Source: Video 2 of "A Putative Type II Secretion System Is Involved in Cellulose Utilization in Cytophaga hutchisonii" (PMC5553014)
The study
C. hutchinsonii is a rod-shaped soil bacterium that digests cellulose by direct contact and is known for gliding over surfaces. The authors disrupt single genes of a putative type II secretion system, a machine that moves proteins from the periplasm to the outside or outer surface of the cell, and compare the mutants with wild type.

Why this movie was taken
It is one of four matching movies (wild type and three mutants) of individual cells. Here chu_3195, encoding the predicted outer-membrane secretin T2S-D, is disrupted by insertion. Glucose-grown cells were diluted to about 10^6 per ml, placed on a glass slide, overlaid with 1% methylcellulose (viscous, to minimize Brownian motion) and left 1 h at room temperature. Single panel, inverted phase contrast, no fluorescent marker; cells look dark on grey. Images 1 s apart, 61 frames; no printed clock or scale bar.

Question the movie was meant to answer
What do individual chu_3195 mutant cells do over time in viscous medium, and do they change position or orientation?

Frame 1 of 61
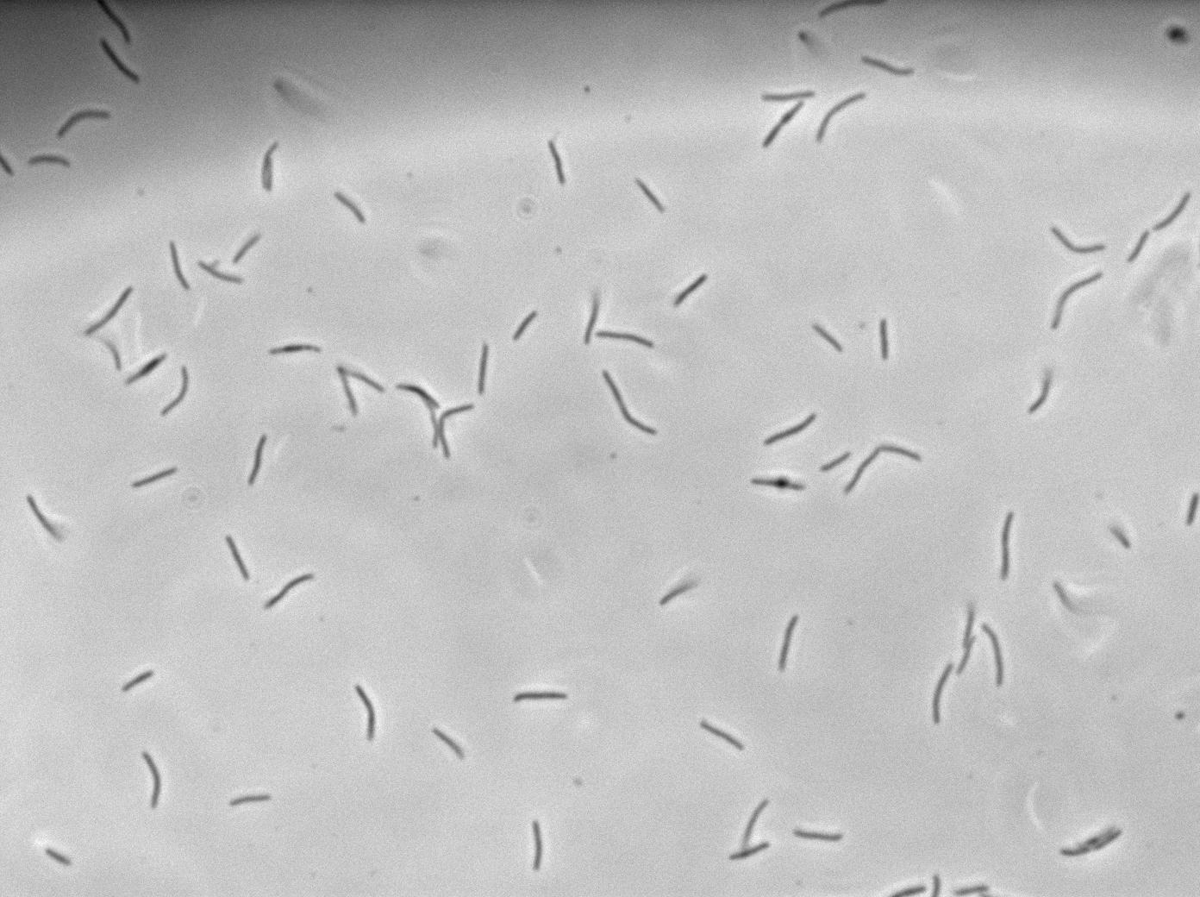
These are *Cytophaga hutchinsonii* cells, slender rods without flagella that normally crawl over surfaces. In related gliding Bacteroidetes, a motor in the cell envelope, driven by the proton gradient, carries adhesins along the cell surface; where an adhesin grips the substrate, the cell is pulled forward. Those adhesins reach the surface through a different machine, the type IX system. The mutant here lacks an intact chu_3195, the predicted secretin that would form the outer-membrane channel of a type II system. The movie therefore asks whether losing that exit route also disturbs movement, perhaps because some exported protein supports adhesion or the motor, or because the envelope itself is altered.

After an hour under methylcellulose, the mutants lie dispersed, mostly singly, with a few touching pairs and small groups and no shared orientation. They keep a rod form, so the disruption has not grossly destroyed cell shape. Many are curved, and some longer ones are sharply kinked, which could be a flexible cell or two daughters not yet separated. Most lie flat in the focal plane near the glass, while a few blur at one end, probably tilted with one pole lifted. One frame cannot show whether any cell is gliding, pivoting or firmly stuck; these positions are the baseline.

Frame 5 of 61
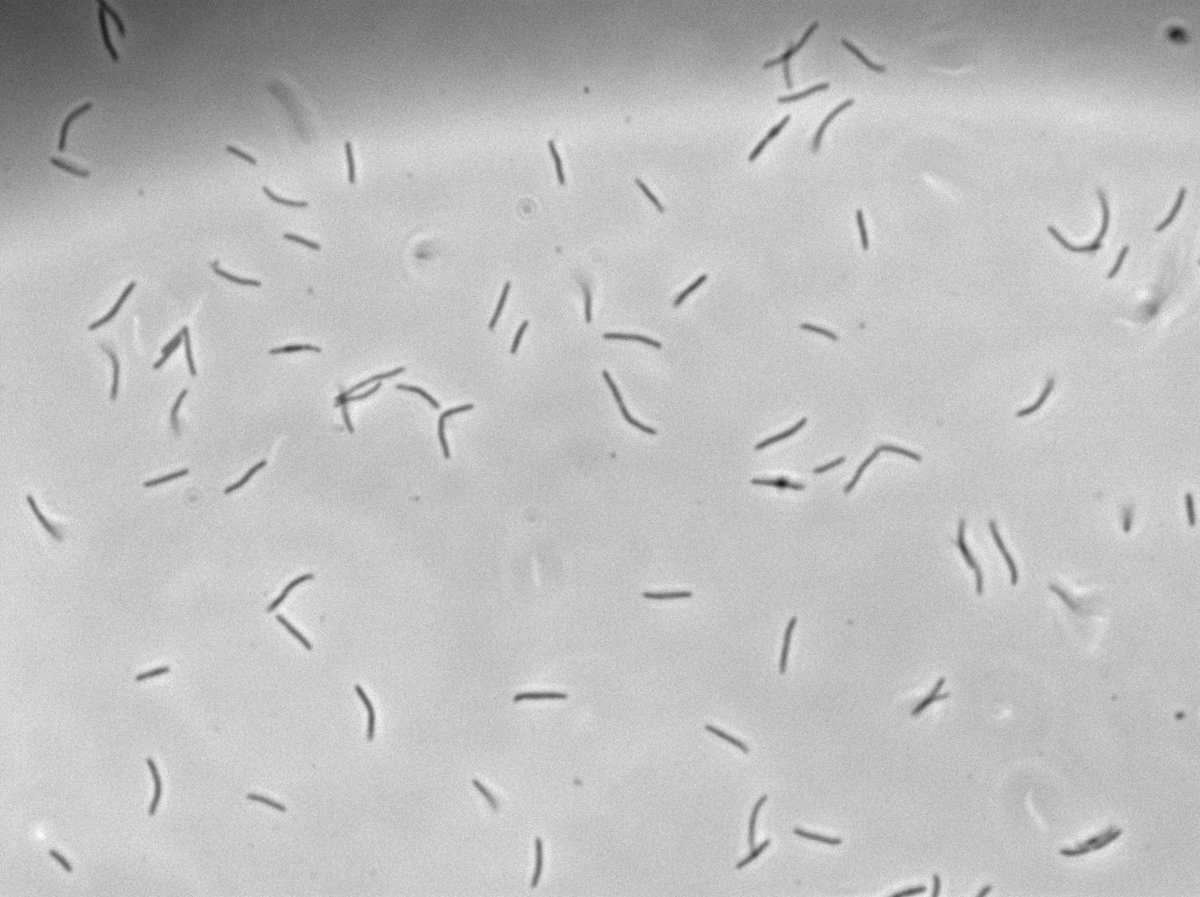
The mutants are gliding, so an intact chu_3195 is not essential for the motor to run or for adhesins to grip the glass. Over four seconds, a nearly upright rod right of centre advances steadily along its long axis by about three body lengths, and a rod in the lower left slides past a stationary S-shaped neighbour. Others head in different directions while neighbours stay put, which argues against flow, and persistent travel on this scale in a viscous medium argues against Brownian motion.

Gliding here includes reorientation: one short rod right of centre mostly turns in place, and another at the upper left swings round as it advances. At the right edge, a long cell curves into an arc against its neighbour; its envelope may be flexible, or an already bent cell may be turning about its axis. In the central cluster, one cell slides off its partners and onto the nearby V-shaped pair, so contact does not lock cells together.

Many cells barely move, including the sharply kinked ones; they may be firmly attached, or their motors paused. Whether speed is normal needs the wild-type movie.

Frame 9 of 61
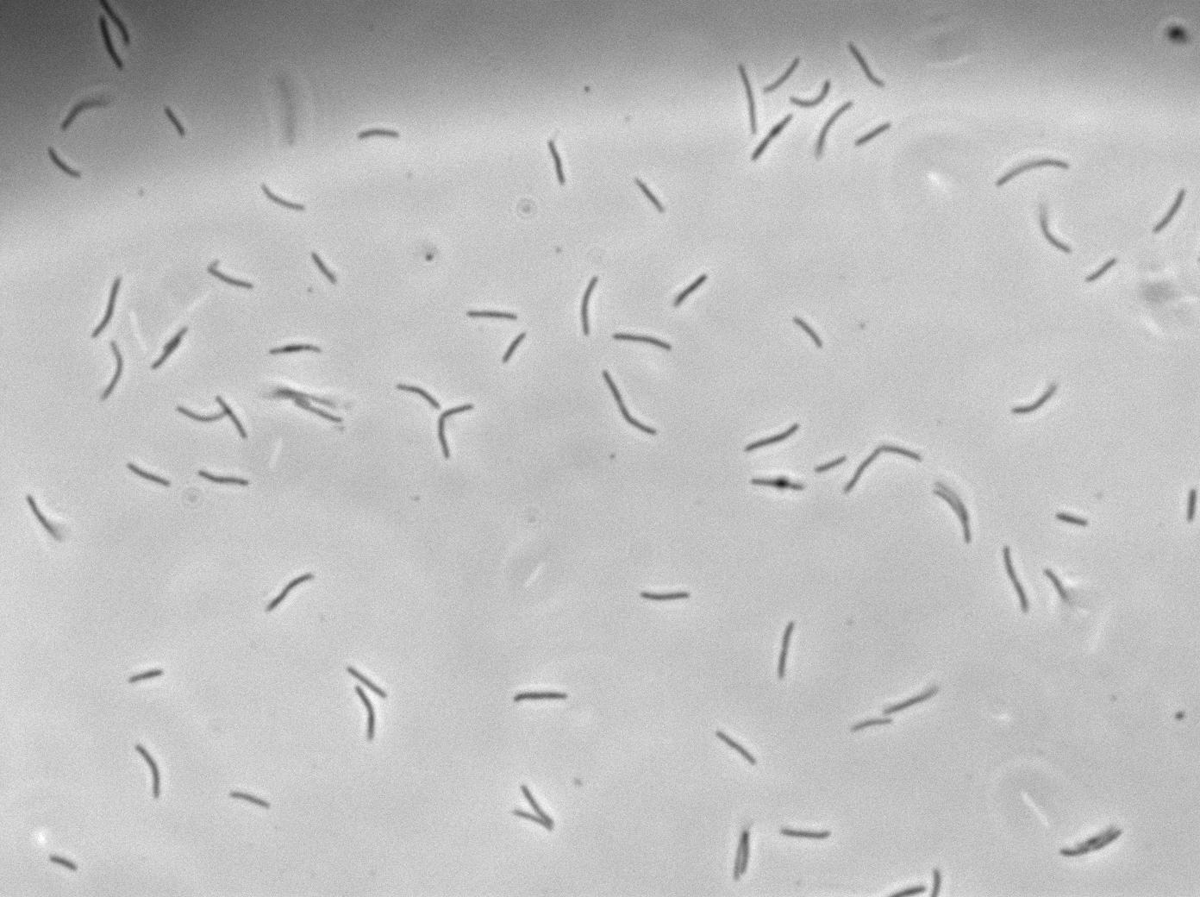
The mutants keep gliding, and turning is now as prominent as forward travel. Just left of the middle, a steep rod swings about 70° around its centre within three seconds, then nearly stops. That suggests adhesins pulling in different directions on the two halves of an anchored cell. A short rod at the upper left instead steers along an arc while advancing. Several separate cells turn clockwise as viewed, against few counterexamples; a handed adhesin track, as described in related gliders, could explain this, but the sample is small.

At the upper right, the long curved cell pulls away from its neighbour and its bend changes from cup to arch within a second. Either the whole cell rolls, or it actively bends.

Contacts form and break. On the left, a rod leaves a clump and crosses over a curved cell; lower down, one partner of an angled pair slides about two body lengths to another cell. The upright rod noted earlier slows and turns beside the top cluster, so neighbours may obstruct or redirect it. Two parallel rods on the right depart in opposite directions, further evidence against flow. The kinked cells and several straight rods remain fixed.

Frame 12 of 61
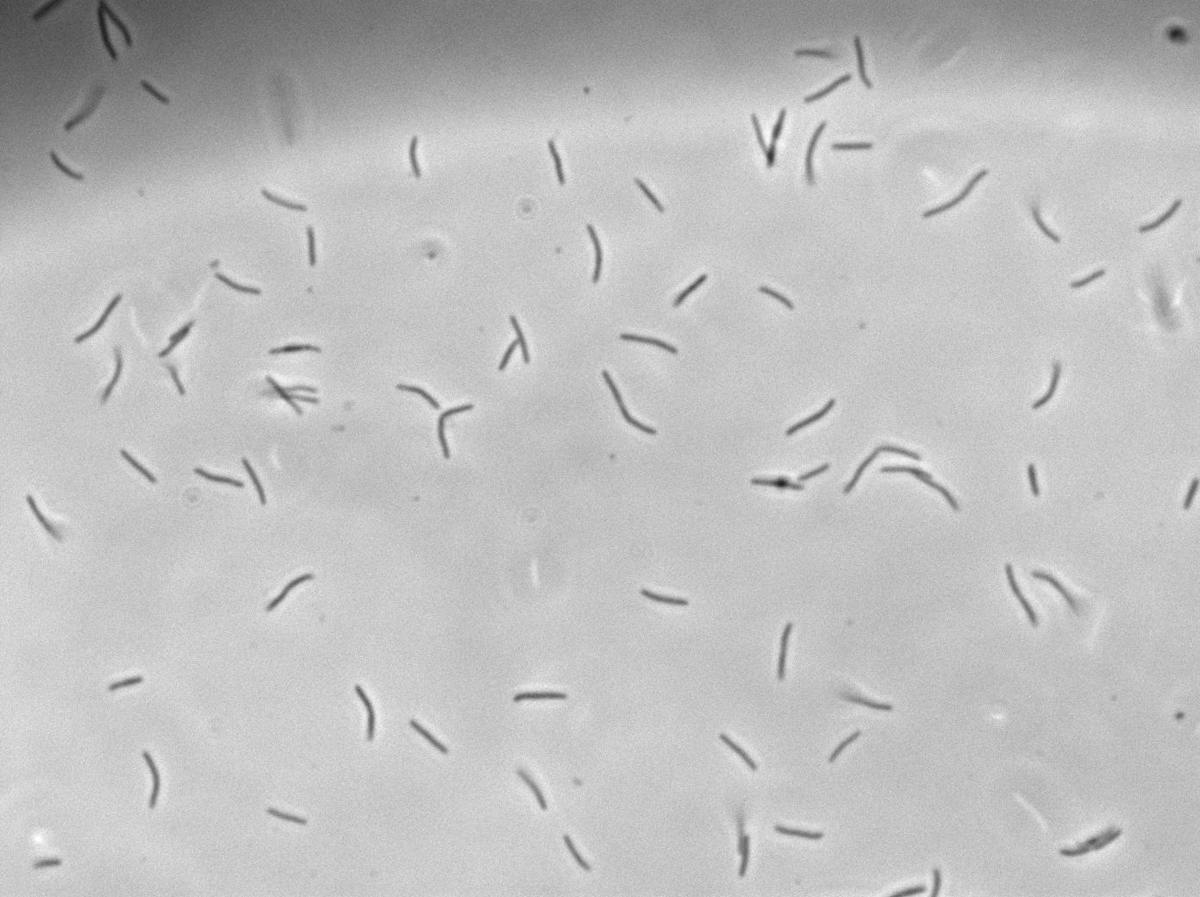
The gliding mutants appear to roll about their long axis as they advance. At the upper right, the long curved cell moves about one body length while its bend reverses from arch to cup and back at successive seconds, then becomes S-shaped. Near the middle, another curved cell glides its own length and also reverses its bend. Rolling would follow if adhesins pull along a helical track; in *Flavobacterium johnsoniae*, gliding cells do rotate about their axis [PMC9870892]. Active bending cannot be excluded at one image per second.

The clockwise bias holds: several separate rods turn that way, two by more than 70° in three seconds, with fewer counterexamples. This suggests that drive or grip is asymmetric between the two ends.

Contacts remain temporary. At the lower left, one rod leaves its stationary partner by nearly two body lengths, and on the right two adjoining cells slide along each other toward a kinked cell. The kinked cells and some straight rods still do not move.

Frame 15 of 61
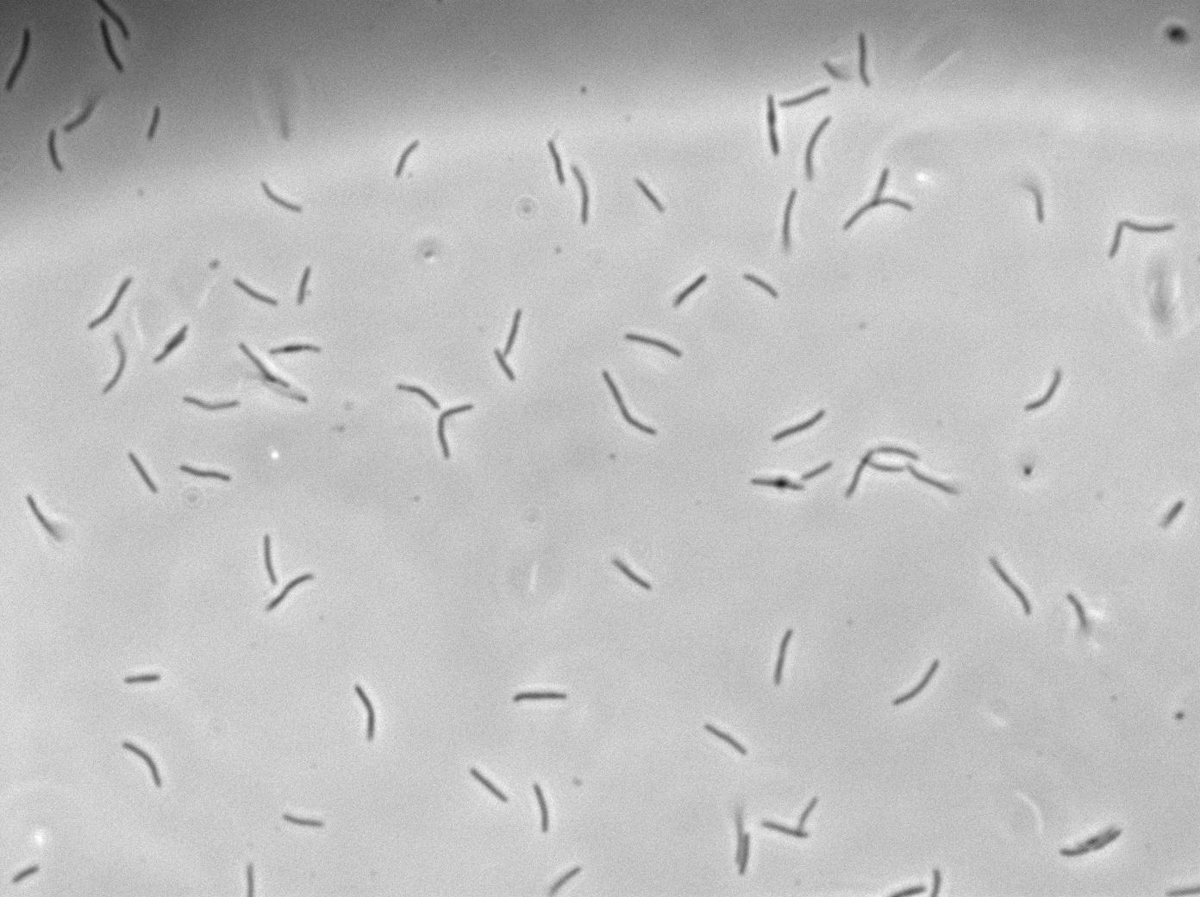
One mutant now raises itself onto a pole. At the right, a short steep rod foreshortens over about two seconds to a dark dot without travelling away. Probably one pole grips the glass while adhesin motion levers the other end up into the methylcellulose. Complete detachment seems less likely, since the dot stays put and in focus.

Gliding also keeps exchanging partners. One arm of the V-shaped pair slides out past its partner and separates lengthwise, and on the left a rod leaves its neighbour and travels about two body lengths to a stationary S-shaped cell. At the upper right, a short rod turns clockwise by more than 90° while gliding onto a long curved cell, whose bend again flips from cup to arch, as rolling would produce.

Clockwise turns still predominate, but several clear counterclockwise ones make the bias modest. The kinked cells remain anchored.

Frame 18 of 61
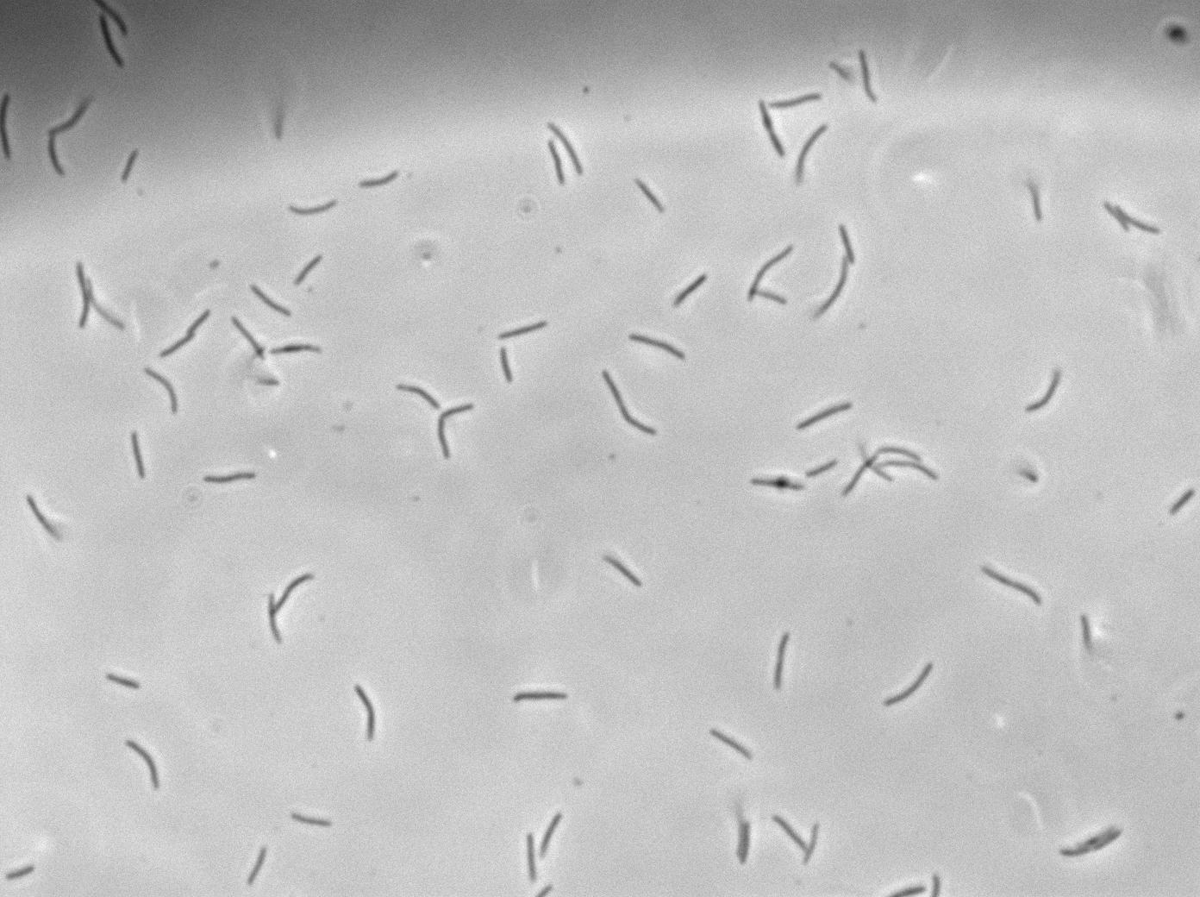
The mutant that stood on end tips over without leaving its spot, which supports a pole grip rather than detachment. The dark dot gains a tail, then becomes a short, blurred, tilted rod by the third second.

Gliding continues, with contacts often serving as pivots. Left of the middle, a steep rod swings clockwise by more than 50° while its lower end stays beside its partner, probably because that pole is held. On the left, a curved cell flips from cup to arch within one second, then glides about a body length, again fitting rolling. Two overlapping cells beside it slide out nearly end to end, while one in the adjacent clump blurs and shortens, probably lifting an end.

Separate cells still turn mostly clockwise; a joining pair at the left and a long cell at the upper right rotate counterclockwise, but those are touching neighbours. An angled shape at the right edge folds shut into overlapping rods, so not every kink is one rigid cell; two kinked shapes near the middle stay fixed.

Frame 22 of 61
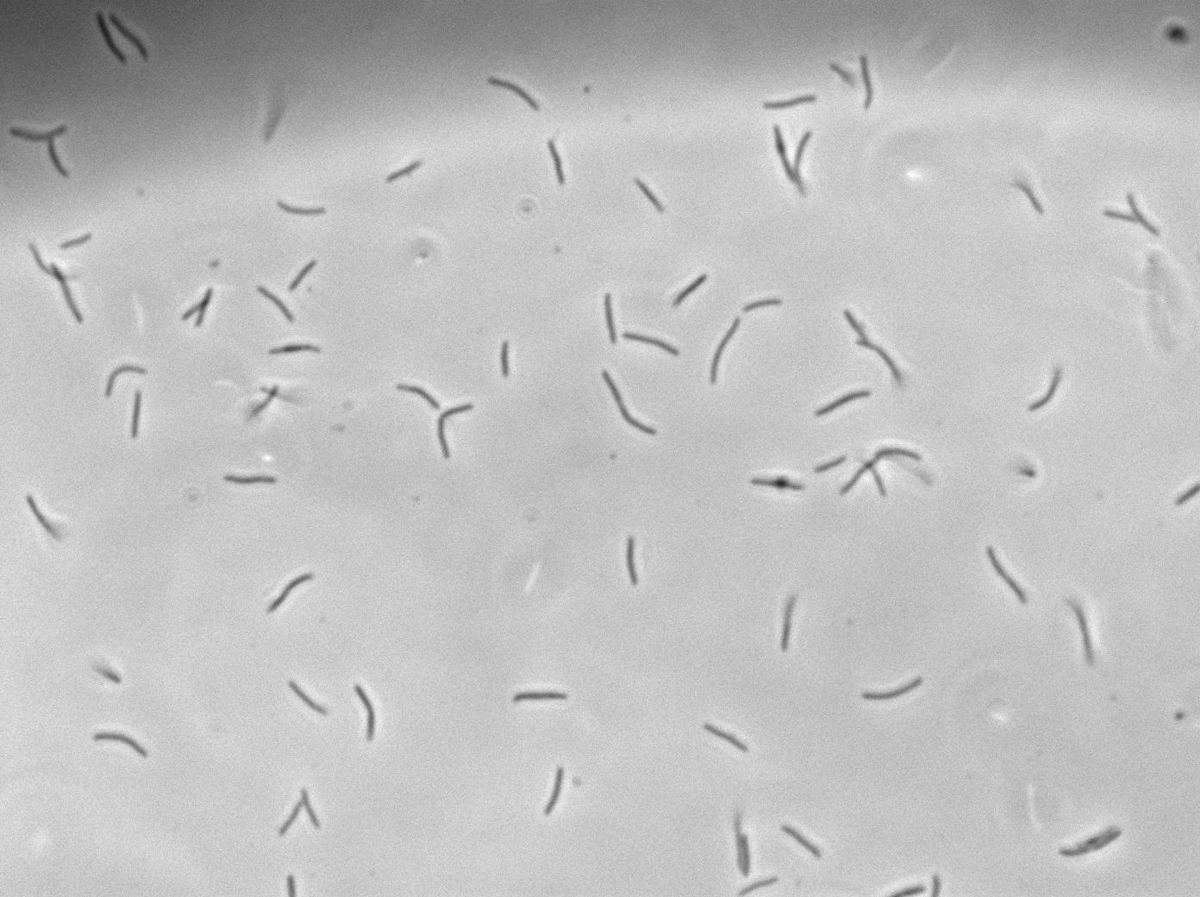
Gliding mutants repeatedly straighten out of angled pairs and part, so these contacts are weak and passing. Left of centre, a rod pulls out end to end from its curved partner, then travels more than a body length away while the partner stays. Near the bottom and right of the top cluster, V-shaped pairs likewise open into single arcs before a gap appears. Probably each cell keeps gliding while poles cling briefly. The reverse also occurs: two end-to-end cells at the left fold across each other.

Near the middle, a rod glides about two body lengths to another cell, then turns clockwise by roughly 80°, suggesting that the leading pole is caught while the motor keeps pulling. Another pivots about 50° in place without a neighbour, so contact is not required. A curved cell at the right reverses its bend within a second while swinging counterclockwise, again compatible with rolling.

The formerly upright mutant remains short and blurred: its descent has stalled, not finished. Two kinked shapes remain fixed.

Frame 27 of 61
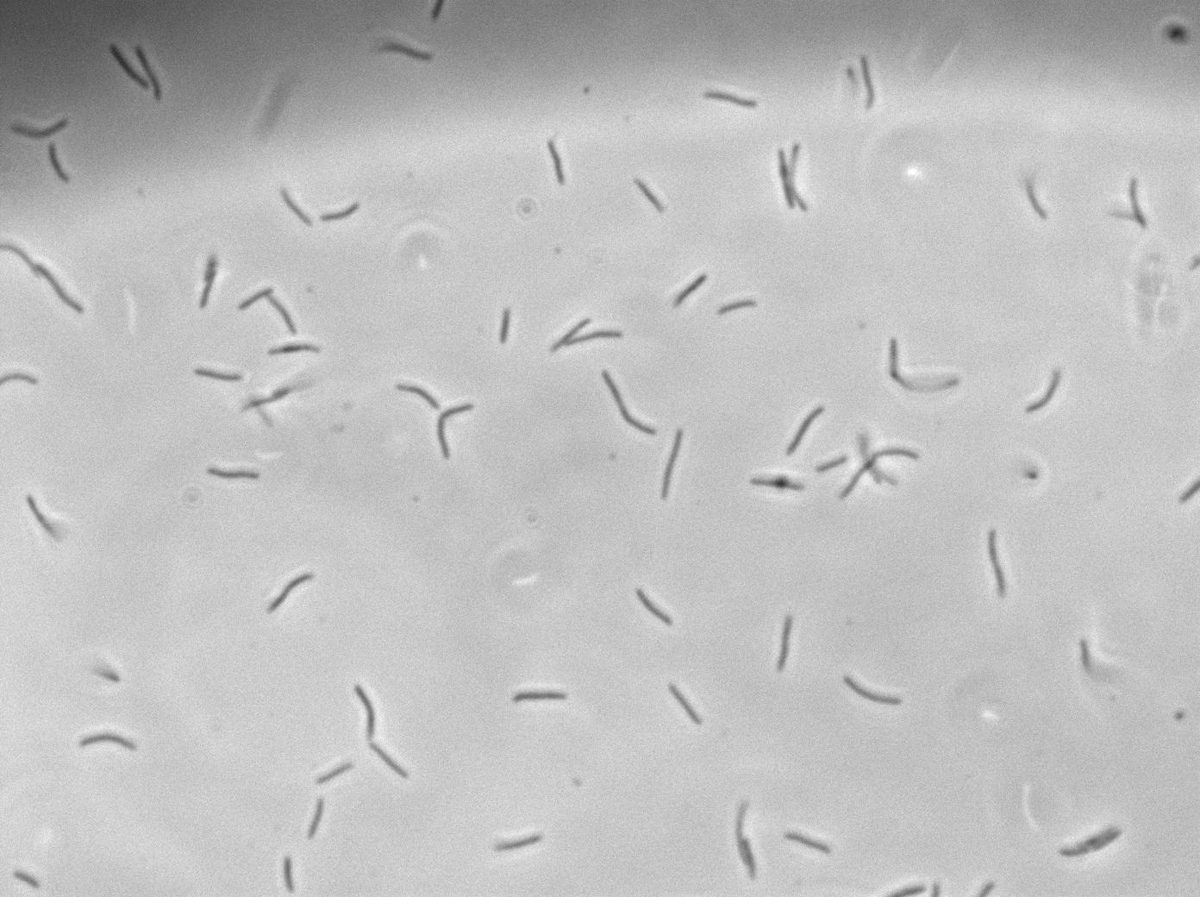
Gliding mutants combine travel, turning and lifting, so grip can evidently change along a cell within seconds. Right of centre, a joined pair folds up, leaving a dark spot with a blurred tail, then reopens as an L with one arm still out of focus. Probably one cell holds the glass while its partner swings up into the methylcellulose and settles again. The formerly upright mutant is almost a dot again, so its descent has reversed rather than simply stalled.

On the left, two neighbours part in opposite directions; one turns clockwise by about 100° as it glides right, which flow would not produce. A long curved cell near the middle leaves its partner by nearly two body lengths while its bend reverses, again fitting rolling. Lower down, a rod slides past a curved cell until they lie end to end, and the nearby inverted V separates into two rods, so it was a pair. The fixed kinked cell near the middle still does not move.

